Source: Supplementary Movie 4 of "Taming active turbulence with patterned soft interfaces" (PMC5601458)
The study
The authors use a cell-free gel of microtubules (bovine brain tubulin), bundled by polyethylene glycol and driven by clusters of Drosophila kinesin-1 with ATP. The gel condenses into a thin, moving layer, an active nematic, at a water/oil interface. They compare layers on an ordinary oil with layers on a patterned liquid crystal.

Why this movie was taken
It looks at the layer on the patterned oil, 8CB in its smectic-A phase. The oil forms circular domains of many sizes (toroidal focal conic domains), made of concentric molecular layers. Two confocal channels recorded simultaneously are overlaid: fluorescence (green) shows the labelled microtubules, and reflection (greyscale) shows the liquid-crystal interface and its domains. Defects are places without microtubules where the surrounding filaments form a parabolic fold (+1/2) or a hyperbolic pattern (−1/2). Single panel after a title card; clock in min:s, last frame 09:58; scale bar 50 µm. ATP and PEG concentrations and frame interval are not stated for this movie.

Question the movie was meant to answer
How are the filaments and defects arranged over a circular domain, and how does this arrangement change with time?

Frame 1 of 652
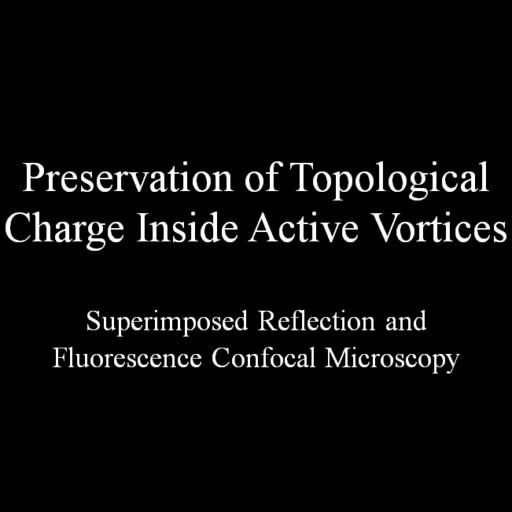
Kinesin-1 motors, joined into clusters, bridge neighbouring microtubules inside bundles that polyethylene glycol holds together by depletion. Each motor burns ATP to step toward a microtubule's plus end, so a cluster linking antiparallel filaments slides them apart and the bundle lengthens. In similar active nematics, this extension makes aligned bundles buckle and fold, creating pairs of +1/2 and −1/2 defects; the +1/2 folds propel themselves, while the −1/2 defects are mostly carried by the flow. On an ordinary isotropic oil this usually gives restless, turbulent-like motion.

Here the layer rests on smectic-A 8CB, whose molecules slide easily within their layers but resist flow across them. Concentric layers in a circular domain should therefore let filaments move around the domain more easily than in or out, probably favouring circulation. Filaments running tangentially around a closed circle must enclose a total charge of +1, most simply two +1/2 defects. The test is whether that sum holds while individual defects move, appear or annihilate.

The layer's state cannot be judged yet: this frame is only a title card, with no microtubules or domains. Its wording, "preservation of topological charge inside active vortices", is the authors' claim, which the coming frames must support.

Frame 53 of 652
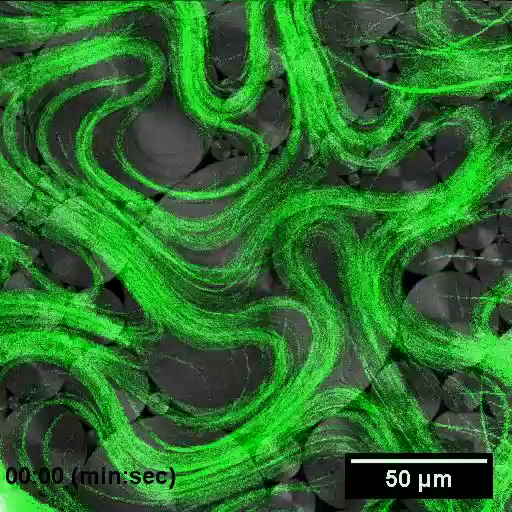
Kinesin clusters have already driven the microtubule layer into a strongly bent state by clock 00:00: dense streams of aligned bundles snake over the 8CB domains and turn back in tight hairpins, as expected when extending bundles buckle. Several hairpins enclose filament-poor cores, the parabolic geometry of +1/2 defects. Right of centre, three streams converge around a small triangular gap, probably a −1/2 defect.

The domains' influence may depend on size. Bundles bend over the two largest domains, one about 100 µm across in the centre and one about 73 µm across at upper left, leaving parts of both nearly bare, whereas wide streams run straight across many domains under about 45 µm. Filaments probably follow the easy-flow direction where a domain is large enough to hold a whole bend; chance overlap of bends with domains could look similar in one still.

No domain yet shows a clear closed ring with two countable +1/2 folds, and a single time point cannot show circulation or conserved charge.

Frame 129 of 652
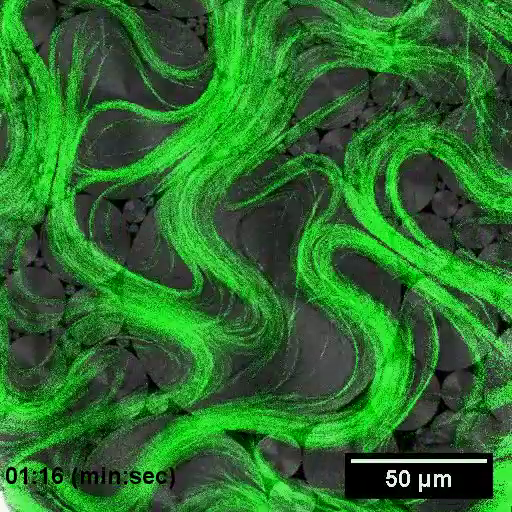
The microtubule layer is being wound up and broken open repeatedly over the large central domain. Filaments coil there at 00:12, bend round a nearly empty interior by 00:24, and break into inward-bowed streams by 00:38. A second coil forms at 00:52, hollows by 01:04 and has opened again now, with a hairpin intruding from the right and an S-shaped stream from above. That suggests a cycle of roughly 40 s, though two rounds are few.

Through coiled and open phases alike, the filaments keep moving counterclockwise around the domain, at about 2 µm/s on average along its circumference, while those on the upper-left domain move clockwise. Kinesin extension probably drives both the winding and the opening. Easy sliding along the concentric layers lets folds wind around the domain, but lengthening tangential bundles should then buckle, bending inward and feeding new folds. Flows from neighbouring regions could also push streams in.

Both coils resemble two interlocked +1/2 folds, consistent with a total of +1. The open phases are too tangled to count, so conservation remains unproven.

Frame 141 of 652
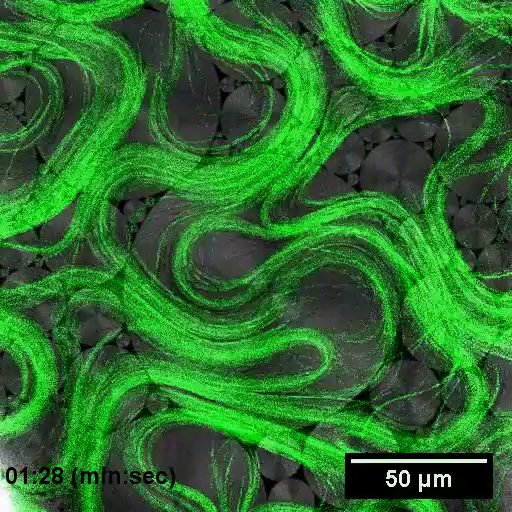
The kinesin-driven layer rewinds into a third coil over the large domain, still counterclockwise. The hairpin from the right sweeps along the upper side to the left, while the hairpin at lower left runs right along the lower side. By 01:28 they interlock as two +1/2 folds. Each apex advances roughly 45–50 µm in 12 s, about 4 µm/s. In other work Drosophila kinesin-1 drives microtubules over glass at about 1 µm/s (PMC3108588), so sliding probably adds up along the extending bundles.

The hairpin that intruded as the last coil broke up is thus also the start of the next winding. Meanwhile, the thick stream bordering the domain's right side moves outward and merges with a neighbouring stream, so filaments are exchanged with the surroundings.

Coils at 00:12, 00:52 and 01:28 support a period near 36–40 s. Two folds persisting here fits a +1 total, but one began near the edge and boundary −1/2 defects are hard to exclude.

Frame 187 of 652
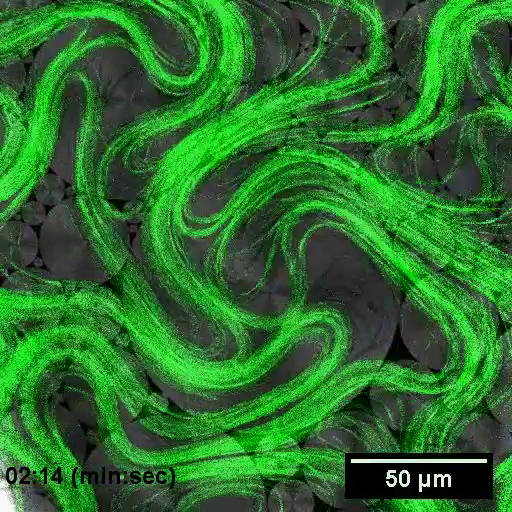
The kinesin-driven layer completes another winding and keeps its counterclockwise sense. After 01:28 the lower fold sweeps up the domain's right side to the top by 01:44, while its partner moves down the left side. Filaments then collect at the rim, and by 01:52 they nearly ring an interior holding only sparse, curved strands, as expected if sliding is easiest along the concentric layers.

This ring does not last. Streams part by 02:00 and bow inward by 02:06, when new folds push in from opposite sides; they interlock now, much as at 01:28. Continued bundle extension probably buckles the ring, although neighbouring streams may push it inward.

This cycle took about 46 s, so my 36–40 s period was too narrow; the rhythm is only approximate. The new coil also contains an extra side fold, and streams meet at a junction near the centre. If that junction is a −1/2 defect, it would offset the fold: total charge could stay +1 while defect number changes, which these frames suggest but do not prove.

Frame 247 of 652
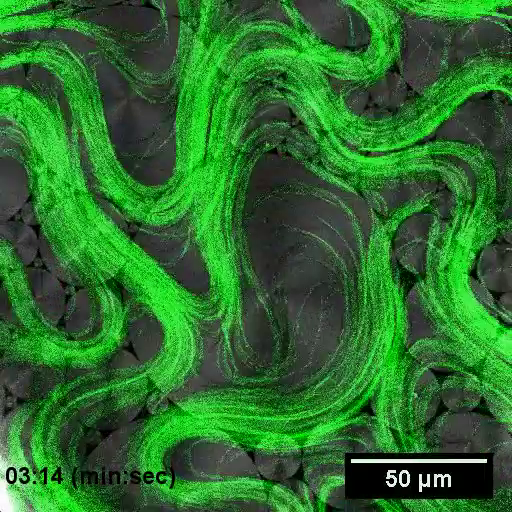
The kinesin-driven layer completes two more windings over the large domain, still counterclockwise. The interlocked folds of 02:14 unwind toward the rim by 02:24, leaving a hollow, nearly ringed domain at 02:34. The bordering streams then bow inward, and by 02:44 hairpins occupy its edge. Two +1/2 folds interlock again at 02:54, and the lower one sweeps up the right side and over the top by 03:04. Now the interior is hollow again, with sparse concentric strands. Coils thus recur after 36–46 s, averaging about 40 s. Extension rate and domain size may set this rhythm, but inflow from neighbouring streams could time it too, and the movie alone cannot separate them.

The extra side fold is gone by 02:24, probably through pair annihilation or expulsion, although neither was seen. The 02:54 coil fits a total of +1. In hollow phases the orientation is too sparsely marked to count charge. Triangular gaps where streams meet at the left and upper-right rim may be −1/2 defects, so the count also depends on where the boundary is drawn.

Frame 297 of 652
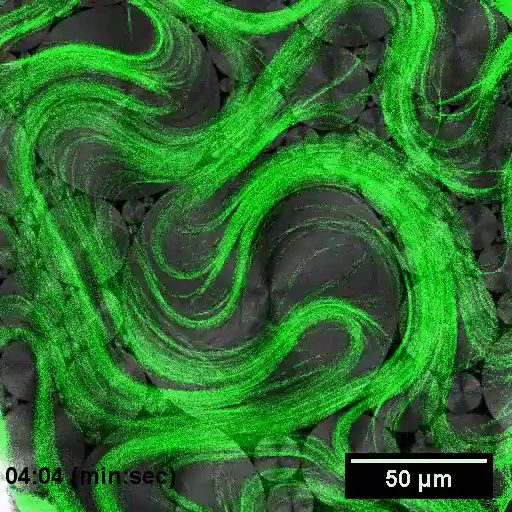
The kinesin-driven layer rewinds twice over the large domain, still alternating between filled and sparse interiors. Neighbouring streams bow in by 03:22, and at 03:32 a fold from lower left interlocks with hairpins entering from the right. An S-shaped bundle still links opposing folds at 03:40 and 03:48, so this coil thins without forming a clean ring. The interior is sparsest near 03:52, yet by 04:04 two +1/2 folds again face each other across the domain, with a thick stream wrapping its top and right side. The circulation stays counterclockwise.

The domain's interior is richest in filaments at about 03:30 and again at about 04:06, roughly 36 s apart, so the earlier rhythm holds although the shapes differ from turn to turn; inflow from outside probably adds this variety.

The extra hairpin at 03:32 and the splayed strands near the lower-right rim at 03:40 hint at additional defects, possibly in ± pairs. By 04:04 the main pattern again suggests two +1/2 folds. This recurring return supports a total of +1 over the domain, although the steps between cannot be counted securely.

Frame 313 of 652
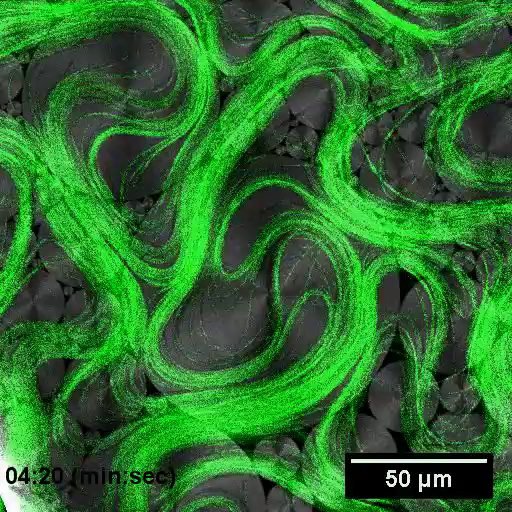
The kinesin-driven layer unwinds one coil, keeping its counterclockwise sense, and the domain's inner region loses about two-fifths of its filament signal between 04:04 and 04:20. In the first 8 s the lower fold climbs the domain's right side, while its partner descends on the left and starts along the bottom at roughly 3 µm/s, much as at 01:28. Both folds turn through about 100° around the domain's centre in 12 s, so a half-turn would take 20–25 s.

The climbing fold does not survive intact. Its outer limb thins at the right rim by 04:12 and has parted by 04:16, leaving a left-facing fold above the other one. The thick bordering stream also splits there, with a new hairpin outside and a triangular junction between streams, probably a −1/2 defect. Extension probably fractured the bundles at the rim, creating a ± pair.

Two main folds at 04:16 again fit +1 inside: the filament orientation turns by +1 around circles that stay inside the junction, but by less around circles reaching the rim. By 04:20 extra inner bends make the count less secure.

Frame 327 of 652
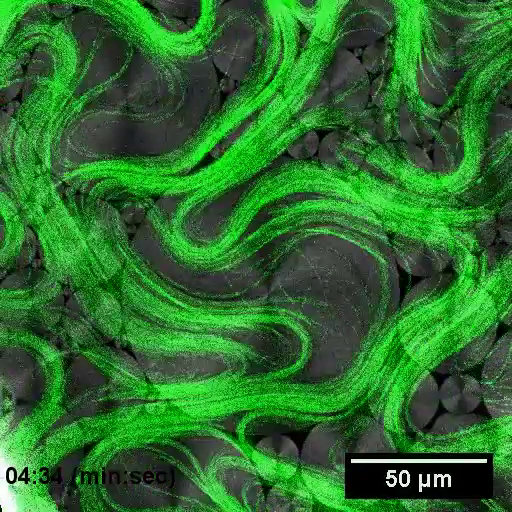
The kinesin-driven layer finishes unwinding one coil and builds the next, still counterclockwise. The interior is at its emptiest around 04:20; sliding then probably stretches its remaining inner bends into narrow loops that part by 04:24. Filaments gather at the rim, and at 04:28 only sparse strands curve round the centre while new bundles begin to enter.

The bordering streams fold inward within seconds. A fold at lower left runs right at about 4 µm/s, matching the first speed estimate, while one from the upper right sweeps left and down. They interlock at 04:34 much as at 01:28, about 30 s after the 04:04 coil.

Two main +1/2 folds again fit a total of +1, so the extra bends left no lasting excess; probably ± pairs annihilated, though I cannot see it directly. The gap where streams meet near the upper-left rim may be a −1/2 defect, leaving the count dependent on the boundary. The large domain at upper left also loses its nested folds and becomes sparse, so emptying is not unique to this one.

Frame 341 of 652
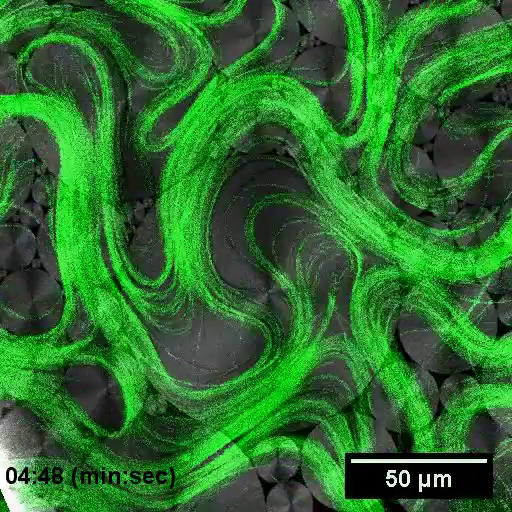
The kinesin-driven layer carries two folds counterclockwise around the large domain, this time keeping both recognisable. The lower fold climbs the right side and reaches its upper part by 04:44–04:48, while its partner descends the left side and turns along the bottom. Each moves through about 110° around the domain's centre in 14 s, roughly a third of a turn, so they do not yet exchange places. The upper fold is fraying into sparse strands, and the bordering stream again parts at the lower right, leaving a hairpin outside and a probable −1/2 gap at the rim. Two +1/2 folds are visible, but with the rim open the filament orientation around the whole domain no longer turns by a full +1. Repetition of the 04:16 break suggests extension weakens the rim there, perhaps making ± pairs.

The upper-left domain refills. A bundle tip pulls away from the left stream at the suspected −1/2 gap, becomes a fold and advances up the left rim at about 3.5 µm/s, while another fold descends the right. This clockwise motion, opposite to its neighbour's, makes their flows agree along the shared border. In bacterial suspensions neighbouring vortices can be coupled into opposite senses by the fluid (PMC6203773), and something similar may act here.

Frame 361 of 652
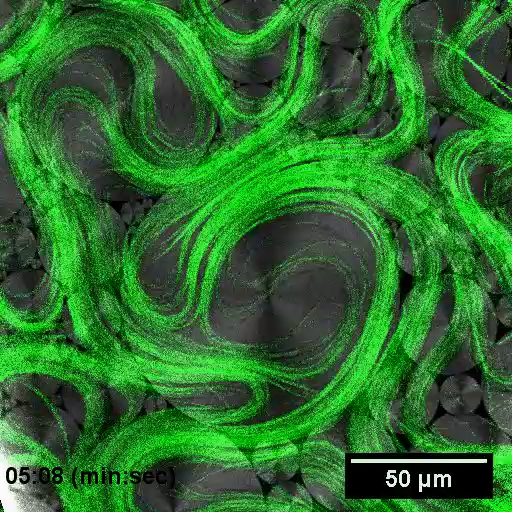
The kinesin-driven layer shows a rim stream buckling into one of the two folds. The interior empties by 04:52, while the stream at the upper right bends sharply inward. By 04:56 it is an S, with one hairpin outside the domain and one inside. The inner +1/2 fold crosses left, then turns down the left side by 05:08, at roughly 4–6 µm/s, slightly faster than before. A tapered tip of the neighbouring stream slides into its core, so extension probably drives the buckling with help from outside inflow.

At the lower left, bundles fray and part by 04:56; their splayed ends gather into a second fold that runs right by 05:08. The two folds continue counterclockwise, but they hug the rim around a centre that is now close to empty, so this is the hollow phase with folds at the edge, not yet a filled coil. This again fits +1, although both were rebuilt at the rim, so the total recurs without particular folds persisting. The outer hairpin frays meanwhile.

The upper-left domain now holds two interlocked folds, the right one descending, still consistent with clockwise rotation.

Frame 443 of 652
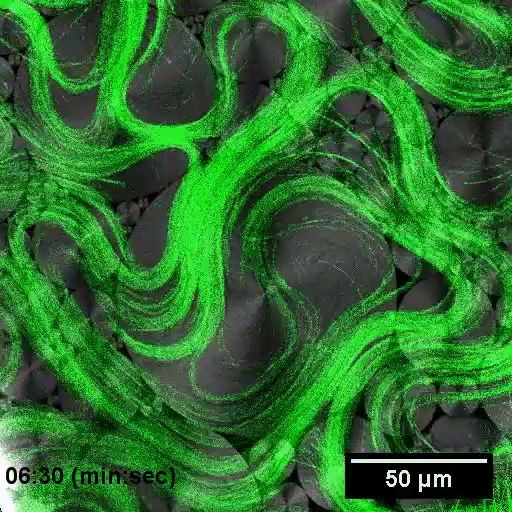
The kinesin-driven layer produces its clearest conserved pair yet, then rebuilds it from outside. By 05:22 a thick stream folds down the left side while another fold rises on the right. The coil is filled by 05:28, about 50 s after the previous one, and at 05:36 both folds interlock inside an almost continuous rim, joined by an S-shaped bundle. From 05:28 to 05:48 the filament orientation turns by +1 around most circles drawn over the domain, two +1/2 folds held for at least 20 s. The inner strands thin meanwhile, probably because sliding stretches bundles and filaments collect at the easy-flow rim.

By 06:04 the ring has broken wide open, and hairpins enter from the right and lower left, much as at 01:28. They become descending left and rising right folds by 06:16, still counterclockwise.

At 06:30 a dense neighbouring stream feeds nested hairpins down the left side, with sparse strands elsewhere, so the total is not countable here. A tight junction at the upper left encloses a probable −1/2 gap. The upper-left domain runs clockwise until about 06:08, then counterclockwise for some 24 s while streams enter from its left and cross it. For that time both domains turn the same way, which weakens the gear-like coupling idea.

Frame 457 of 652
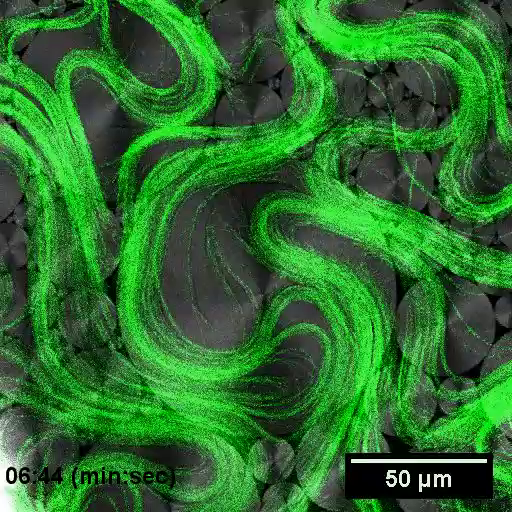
The kinesin-driven layer turns the stream entering on the left into another winding. Its nested hairpins swing down the left side and then right along the bottom at about 3 µm/s, forming the coil's left fold. From 06:36 the stream on the right bends into a second fold, which pushes left at roughly 4 µm/s by 06:44. The folds interlock counterclockwise around an interior holding only thin curved strands, so two +1/2 defects and a total of +1 are again the simplest reading, recovered within 14 s. That sum holds inside the domain but falls nearer the rim, where the streams meeting at the upper right may enclose a −1/2 defect.

On the upper-left domain, the bundle bridging the junction at its lower edge thins and parts between 06:36 and 06:40. By 06:44 its remnants border two separate bends with an empty wedge between them, and the flow over that domain is clockwise again. Extension probably stretched this bundle until its overlaps failed, which could redistribute defects without changing the large domain's own total.

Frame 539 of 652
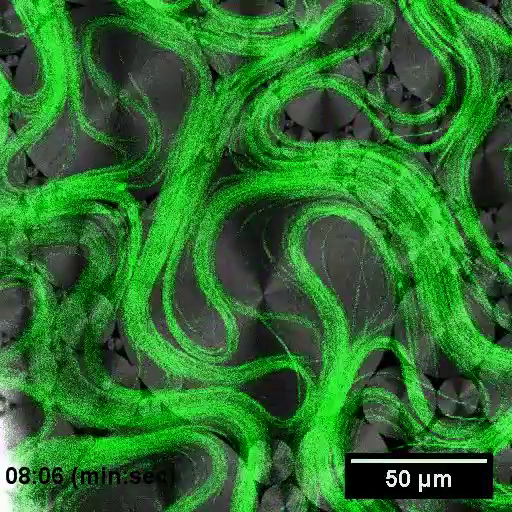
The kinesin-driven layer keeps rebuilding a two-fold vortex on the large domain while its smaller neighbour reverses. At 06:58 thin interlocked folds lie inside a nearly continuous rim. By 07:12 a fresh stream bends in from the upper left as another fold points up the right side, but by 07:24 the right side has splayed into frayed ends and nested hairpins, too tangled to count. A wound, nearly ringed pattern returns at 07:40. A hairpin pushes in from the right by 07:52, and now one fold points down on the left and one up on the right. The circulation stays counterclockwise throughout. Two folds are present, but probable −1/2 gaps at the upper-left and lower rim leave the sum around the domain below +1.

The upper-left domain stops turning clockwise at about 07:24 and then runs counterclockwise at roughly 2 µm/s. Its old strands have thinned away by 07:30, and a broad stream then bows in from the left, pushes right along the bottom and turns up the right side by 07:50. Inflow into a nearly empty domain probably sets the new sense. Both domains now turn the same way although their flows oppose along the shared border, so a simple gear-like coupling is not required.

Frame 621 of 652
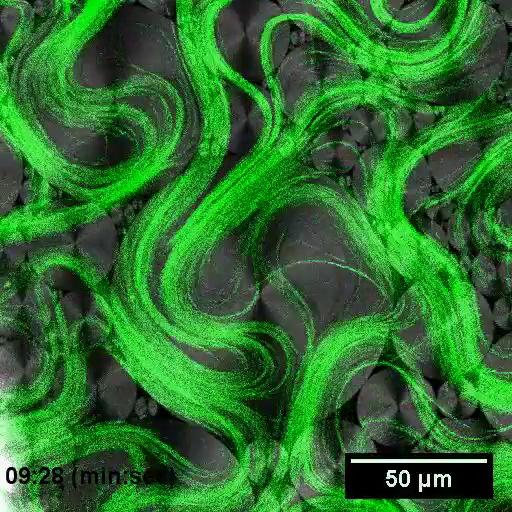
Kinesin-driven sliding keeps rebuilding a two-fold arrangement on the large domain, even as its rim repeatedly fails. At 08:06 one +1/2 fold points down on the left and another up on the right, with an open rim between them. By 08:32 the right side has opened, with frayed bundle ends and an entering hairpin pointing left. By 09:00 one fold points right along the bottom and another up on the right, around a sparse centre. At 09:14 the left rim gapes, yet a tapered fold points left near the top, opposite the right-hand fold. The circulation remains counterclockwise throughout, although individual folds are replaced too often to be followed round.

Now nested folds push right along the bottom, while the right-hand stream bends outward to a rim junction, leaving the second fold and total uncertain. The recurring arrangement still points to selection by easy sliding along the smectic layers, with bundles supplied from neighbouring streams.

The upper-left domain also goes from nearly hollow at 09:14 to coiled now, with an S-shaped bundle joining two folds. It has turned counterclockwise, at about 1–2 µm/s on average, for this whole interval, so its reversed sense is lasting and both domains rotate alike.

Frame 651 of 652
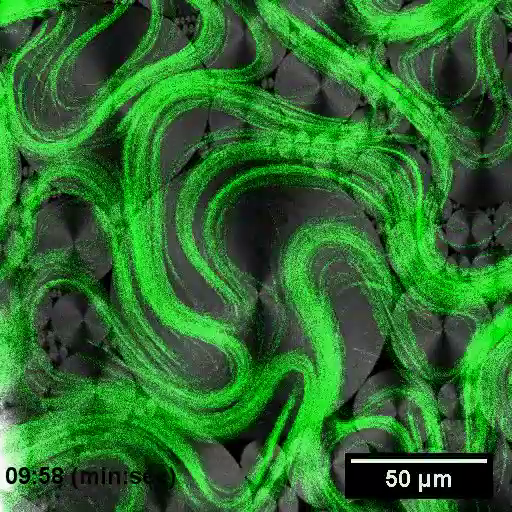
The kinesin-driven layer ends the movie by unwinding one coil and building another, still counterclockwise. The folds pushing right at 09:28 are swept up the domain's right side, and by 09:38 bundles nearly encircle a sparse interior. The upper-right stream then buckles into a hairpin that crosses left and turns down the left side at about 4–6 µm/s, matching the 04:56 episode. As its tip frays, the neighbouring left stream folds right along the bottom while another fold rises on the right. The interior is emptiest at about 09:46 and is filling again at 09:58, when these two folds most simply give +1, though both were rebuilt from rim streams and the frayed fold makes 09:52 hard to count.

The upper-left domain's S-shaped coil turns counterclockwise at first, then thins to a few strands by 09:44, probably through stretching, before a U-shaped stream enters. Its circulation fades almost to nothing, as expected if sense is lost when few bundles remain. A triangular gap below it is probably a −1/2 defect.

Overall, the large domain repeatedly selects a two-fold, +1 vortex; the movie supports recurrence better than uninterrupted conservation, because filaments cross the rim and the total depends on where the boundary is drawn.

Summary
Kinesin-1 clusters slide antiparallel microtubules apart, so PEG-held bundles lengthen, buckle and fold into +1/2 defects. Smectic 8CB probably steers this flow, because its concentric layers let filaments slide around a domain more easily than across it. By 00:00 the layer was already strongly bent. Over the large central domain, roughly 100 µm wide, bundles coiled as two interlocked folds (00:52, 01:28), unwound toward the rim leaving a sparse interior (01:52, 02:34), then bowed inward and coiled again (02:14, 02:54). The interior refilled every 32–50 s through the first seven minutes, averaging about 40 s, and less regularly later. Circulation was counterclockwise in every 2 s step of the movie. Folds moved at about 3–6 µm/s and, where tracked, turned about 100° in 12 s. The rim was open: streams buckled inward to supply new folds (04:56, 06:36–06:44), while bundles frayed and parted. The upper-left domain, about 73 µm wide, behaved differently: it turned clockwise at first, counterclockwise briefly at 06:08–06:32, and counterclockwise from about 07:24 until it emptied near 09:50. No slowing was evident over ten minutes.

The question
The movie answers partly. Over the large domain, filaments most simply form two +1/2 folds, a total of +1, circulating around a sparse centre. This is clearest at 05:28–05:48, when filament orientation turns by +1 around most circles drawn over the domain for at least 20 s; 00:52, 02:54, 05:08 and 09:58 agree. A secure +1 appears in about a third of frames, against 1–3% for equal circles over small domains, where streams simply cross. Over time the pair winds, thins and is rebuilt, often from outside streams, so the arrangement recurs although individual folds do not persist. Conservation over the whole movie is not shown: on fixed circles the sum often falls to +1/2 or 0 when the rim opens (04:40–04:48, 08:06), probably because −1/2 defects lie there and filaments are too sparse to mark orientation. In other work on circular cavities with hard walls the total stays +1, negative defects gather at the wall, and new +1/2 defects replace old ones (PMC9637202); here the boundary is soft and leaky.

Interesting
First, handedness is local and reversible. The large vortex never reversed, but the upper-left one did, and for its last two minutes of rotation both turned the same way. Molecular chirality cannot therefore fix the sense, and gear-like coupling does not enforce it. The lasting reversal came as the smaller domain emptied and a stream entered from its left, so inflow may set the sense. I am sure of the reversal, unsure of the cause. Scoring reversals against domain size and emptiness, in isolated and adjacent domains, would test this.

Second, folds advance several times faster than Drosophila kinesin-1 moves microtubules over glass, about 1 µm/s (PMC3108588), and coils recur semi-regularly. Sliding probably adds up along bundles, with extension rate and domain size setting the rhythm. In another movie of the study a larger swirl breaks and re-forms about every 134 s, which fits a size effect, but its activity may differ. My confidence is moderate. Varying ATP across domain sizes, while tracking sparse labelled filaments, would separate these.

Third, bundles repeatedly thin and part at the rim (04:16, 04:48, 04:56) and at a junction outside (06:36–06:40). Extension may exhaust filament overlaps, creating ± pairs and refreshing the coil. The parting is clear; the mechanism is a guess, and out-of-plane movement could mimic it. Varying PEG or microtubule length, with faster volumetric imaging, would test it.

